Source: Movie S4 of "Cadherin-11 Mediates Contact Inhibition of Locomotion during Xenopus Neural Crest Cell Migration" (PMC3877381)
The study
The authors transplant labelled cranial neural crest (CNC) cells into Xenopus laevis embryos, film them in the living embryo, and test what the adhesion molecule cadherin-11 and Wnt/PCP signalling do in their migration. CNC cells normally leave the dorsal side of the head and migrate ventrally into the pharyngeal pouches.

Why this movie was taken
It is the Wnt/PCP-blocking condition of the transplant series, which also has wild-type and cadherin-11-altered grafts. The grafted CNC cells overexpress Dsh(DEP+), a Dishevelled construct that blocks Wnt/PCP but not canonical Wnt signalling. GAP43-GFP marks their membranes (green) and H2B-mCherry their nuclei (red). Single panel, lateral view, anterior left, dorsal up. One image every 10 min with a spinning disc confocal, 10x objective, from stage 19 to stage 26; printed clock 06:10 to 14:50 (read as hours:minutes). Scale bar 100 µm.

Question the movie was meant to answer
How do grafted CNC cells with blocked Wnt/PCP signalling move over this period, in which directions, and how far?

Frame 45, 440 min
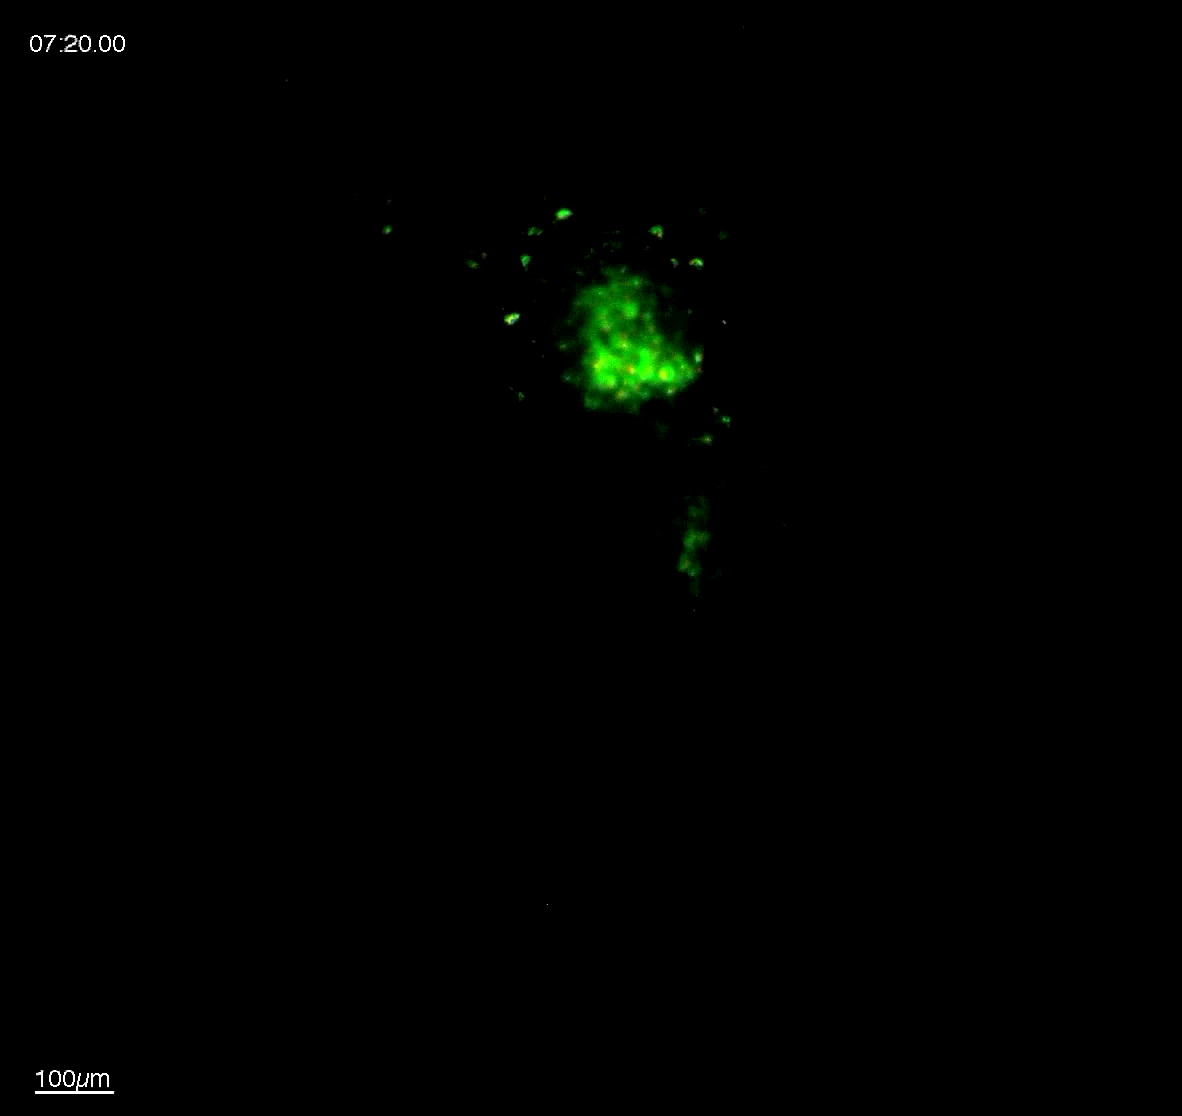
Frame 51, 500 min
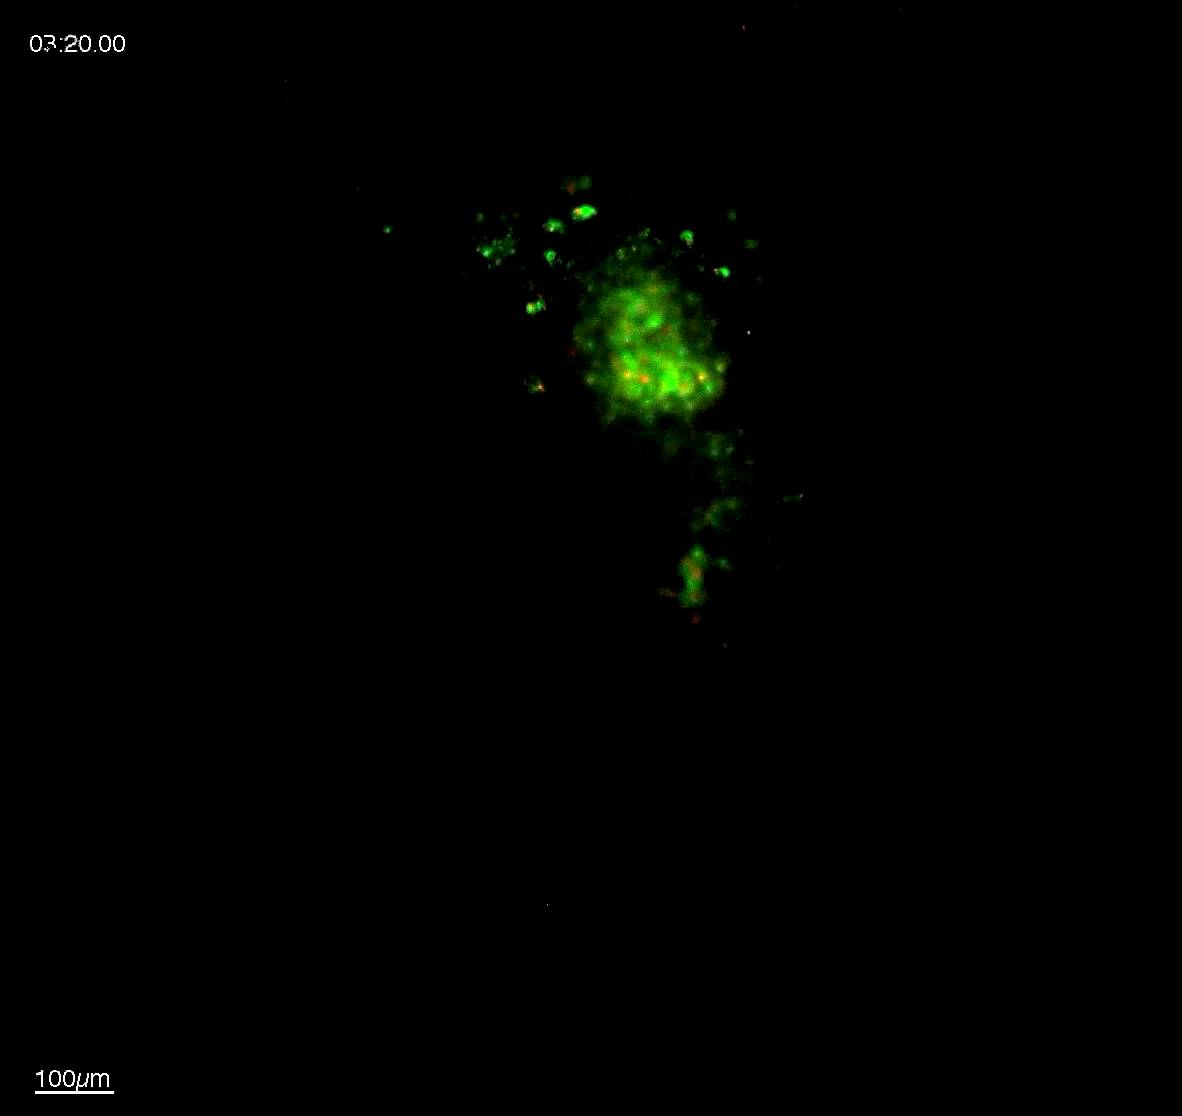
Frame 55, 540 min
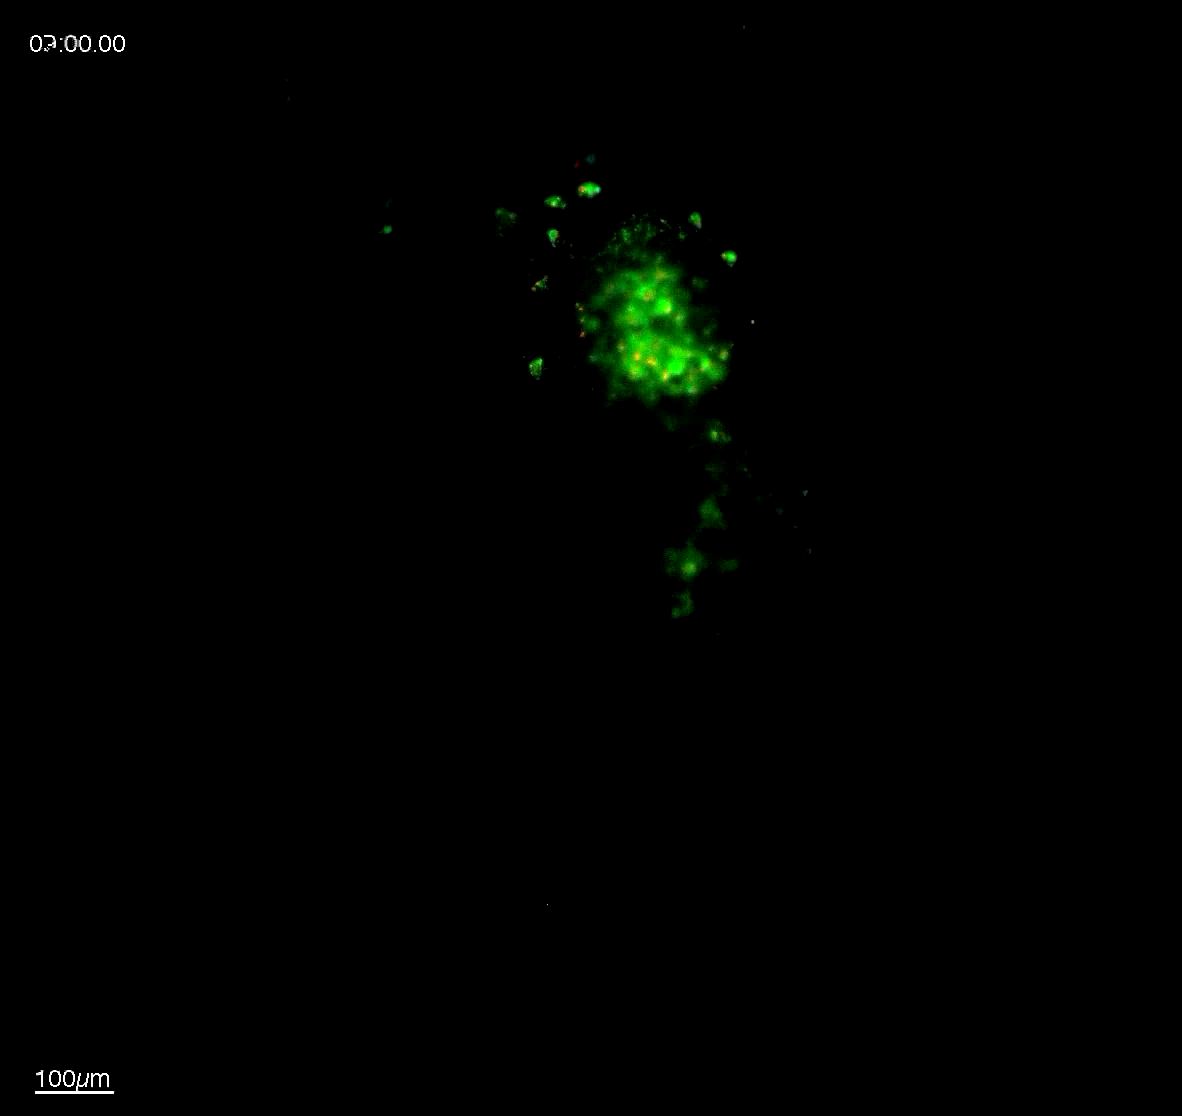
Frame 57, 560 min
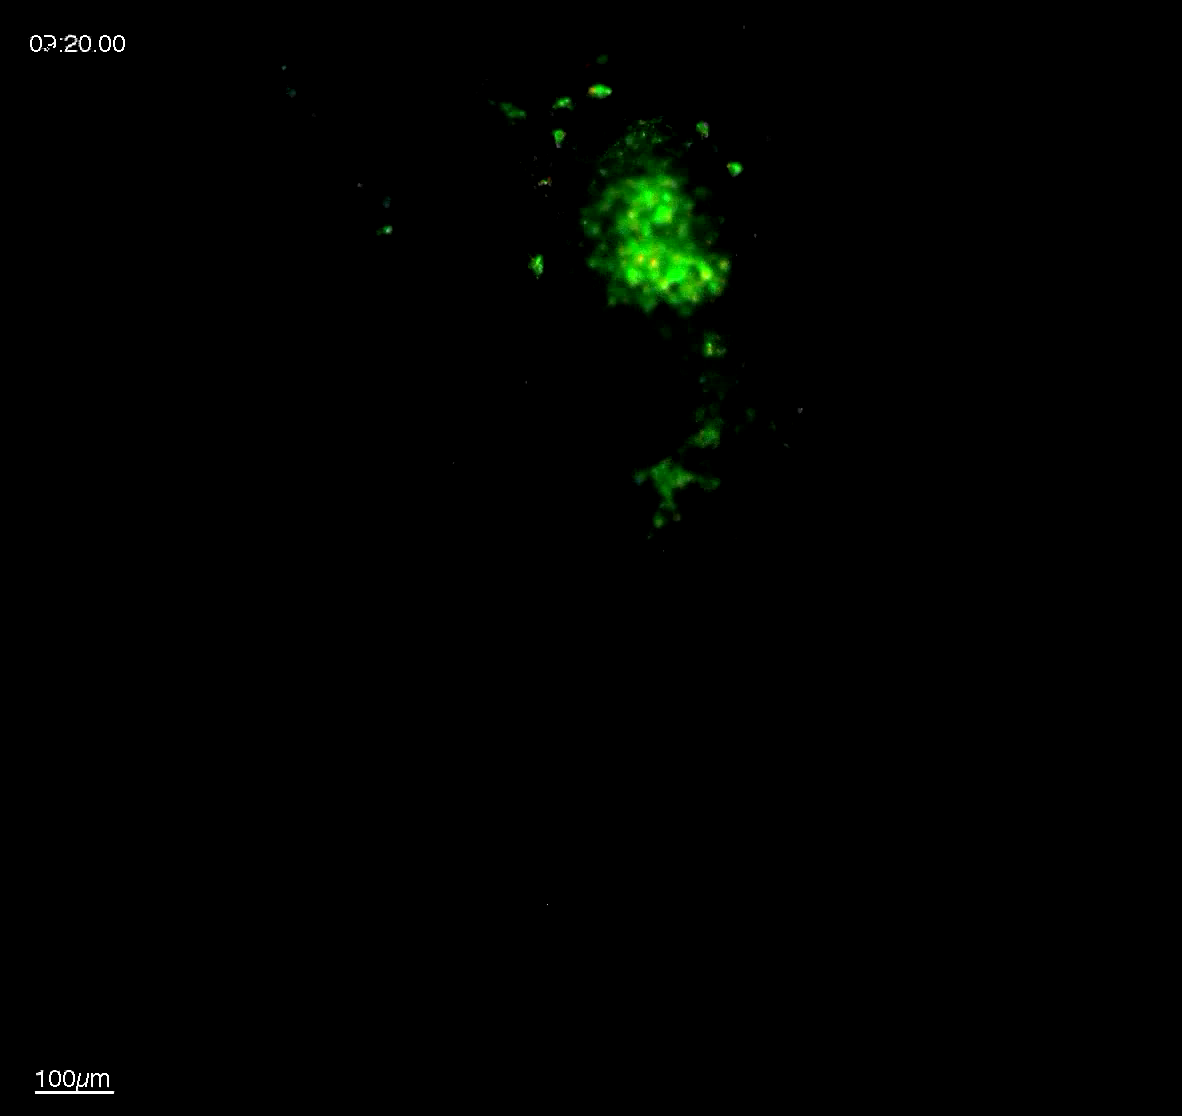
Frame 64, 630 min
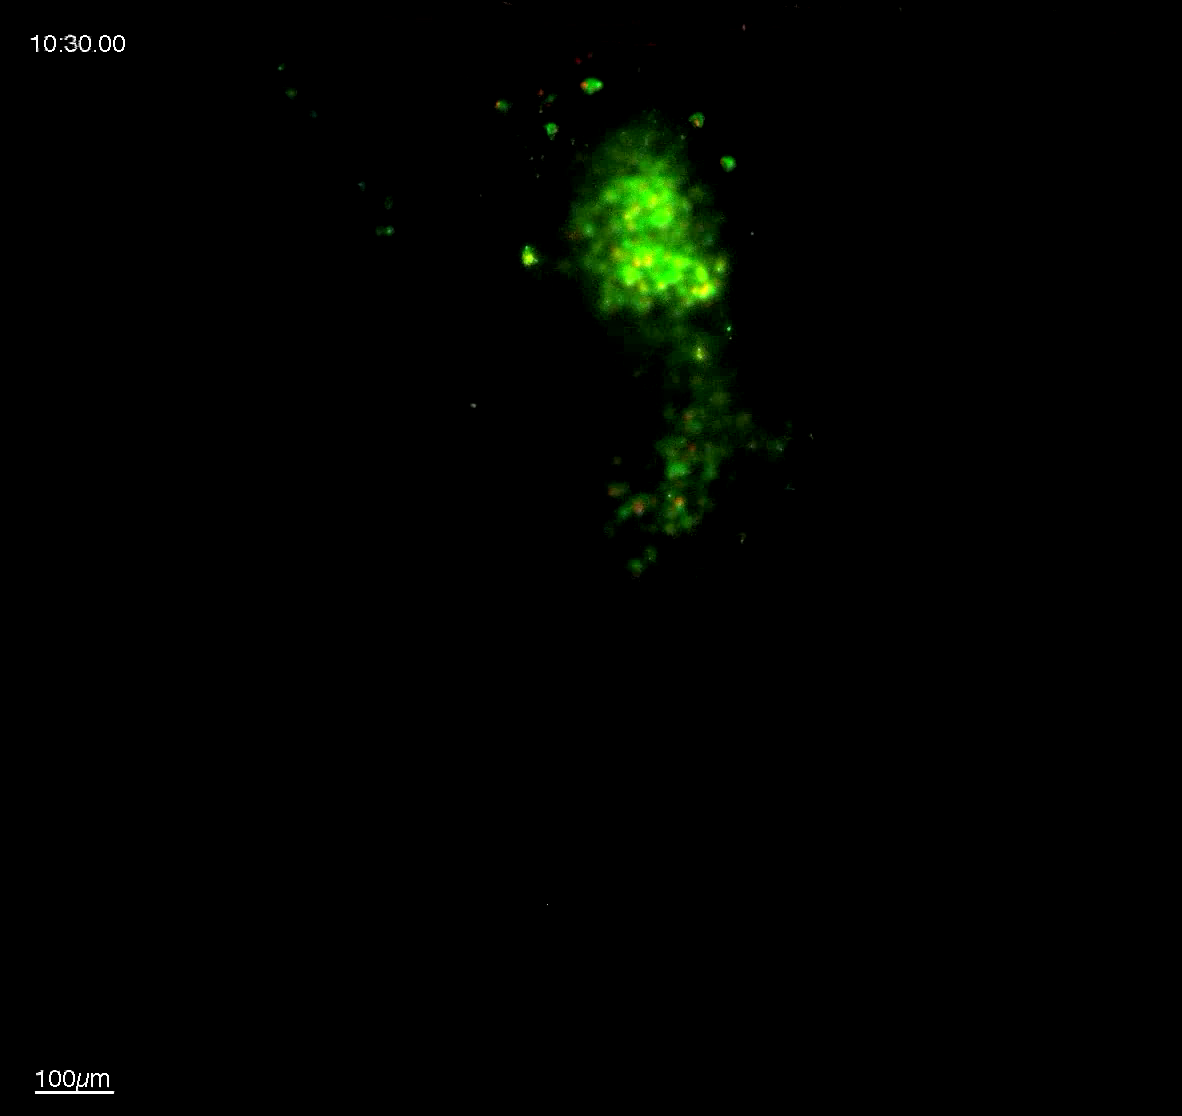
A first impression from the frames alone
A fuller ventral stream may exist under PCP block but be visible only in the few brighter frames. Seen: at 390, 500, 630 and 710 min the graft and its surroundings brighten, and each time a fuller trail of donor cells appears in the same place. Compared only with one another, these frames show a thin broken trail at 390 and 500 min, a dense trail at 630 min, and a fan with a posterior branch at 710 min. The intervening frames show only scattered cells. Inference: cells cannot leave and return in 10 min, so a deeper or dimmer population is probably present throughout and growing. The sparse outflow would then be partly a detection effect, and Dsh(DEP+) might reduce or delay emigration less than most frames suggest. The brightening may itself differ in depth or gain between these frames, so the growth is not secure.

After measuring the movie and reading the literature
Blocked crest graft's ventral stream is under-shown
In one frog embryo graft with blocked Wnt/PCP signalling, a few bright frames show about two to three times more cell nuclei heading downwards than neighbouring frames, mostly because cells already there are too dim in the other frames, yet the stream still looks thinner than in the one normal graft filmed.

Two decisive tests could not be run: counting nuclei in the raw z-stacks at matched depth, and reading the exposure records. What follows concerns one Dsh(DEP+) graft.

Neural crest with blocked Wnt/PCP signalling is expected to leave the dorsal head poorly, and most frames of Movie S4 show only a thin scatter of cells below the graft. The first reader saw this scatter become a fuller stream in four brighter frames. All four are confirmed: signal below the graft rises 1.8 to 4.4-fold in green and 2.9 to 6.3-fold in red. At 630 and 710 min there are 35 and 38 red, nuclei-like peaks, against medians of 11 to 18 in ordinary frames. At 500 min the excess is small next to the following frame.

Most of these cells were already there. In the two nearest ordinary frames, 12/14, 23/23, 31/37 and 33/38 peaks of the four bright frames lie on donor signal, more than for any of 42 displaced masks. Even a single adjacent frame holds 25-32 of the 37-38 late peaks. The stream is therefore mostly dim and broken up by a black level clipped to zero, rather than hidden; only 5-6 late peaks lack signal in both neighbours. Frames at 300-340 min brighten as strongly in red yet show only 5-7 peaks, so brightening alone does not paint a stream.

Why these frames are brighter is inferred. At 630 and 710 min trail objects gain more than dorsal debris of equal brightness (p=0.004 and 0.007), which suits a change of focus or depth. Against this, one ordinary frame also differs (p=0.016), and the earlier bright frames do not, so gain remains possible there. Two of three other transplant movies also jump in brightness; wild type does not.

The stream grows until 630 min in both frame classes, then plateaus; depth was not matched, so the amount is unsafe.

The reader's wider point is only modestly true. The ventral share of donor area reaches 0.37-0.40 in bright frames, against 0.15-0.19 in ordinary frames and 0.48-0.63 in wild type, and the gap to wild type widens at stricter thresholds. Delay was not tested.

The paper already holds most of this: some cells reach the pouches, Figure 1D shows fused, incomplete streams, and Figure 2D's stage 26 panel appears to be the last movie frame with less clipping and a fuller fan. Dsh(DEP+) effects on crest were known. What remains is a caution for anyone counting emigrants from this movie.

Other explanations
Uniform gain or contrast only: not excluded at f40, f47, f51 (about 0.5); less likely at f72 (0.3) and f64 (0.2), where trail objects gain more than dorsal ones at matched brightness. It would still mean that cells are dim rather than absent.
Optical haze rather than cells: a blurred halo is real at f64 and adds area (28% of f64 trail area is uncovered), but 31/37 peaks match ordinary signal and f31/34/35 show no trail. 0.05 as sole cause.
Real arrival and departure in 10 min: requires cells to cover 200-300 um out and back between frames. Below 0.01.
Compression or spliced frames: duplicates exist elsewhere, bright frames have content consistent with neighbours. 0.02.
Apparent growth caused only by deeper sampling at f64/f72: core red is similar (48, 45, 43, 42 at f47, f51, f64, f72) but graft area is about 20,000 against 13,000 px, so depth is not matched; ordinary frames grow too. 0.15.

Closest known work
Nearest: PMC3877381 (source, opened): the same graft; reports partial, disorientated ventral migration and prints the fuller fan in Fig 2D. Left as new: only that the movie's ordinary frames under-show the emigrants, with counts.
PMC4197537 (opened, passages): states that Dsh-DEP+ inhibited Xenopus crest migration (De Calisto 2005) and gave defects in zebrafish (Matthews 2008), milder in trilobite; mouse Vangl2 mutants migrate normally. Same perturbation class, nothing on detection.
PMC4683079 (opened, passages): PTK7/Ror2 in Xenopus crest; a different perturbation, partial percentages of migration defects.
PMC12083869 and PMC5536867 (search openings only): crest contact inhibition; not a test of this point.

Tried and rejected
A separate hidden deep population: narrowed, because 25-32 of 37-38 late peaks are faintly present in a single adjacent ordinary frame.
Uniform gain: disfavoured at f64 and f72, not at f40/f47/f51; ordinary f60 also shows a trail-dorsal difference (p=0.016), which weakens the depth argument.
f40 area-based persistence: coverage 0.58, below its null maximum of 0.63; the peak test passes (12/14, null maximum 6).
Fixed spot as a gain reference: fluctuates between frames, supportive at f64 only; second spot has constant values and is uninformative. Core green saturates.
Ventral share against wild type: gap never closes and widens with threshold, against a strong reading that PCP block barely reduces outflow.
De Calisto 2005 and Carmona-Fontaine 2008 were not found in the searches and not read.

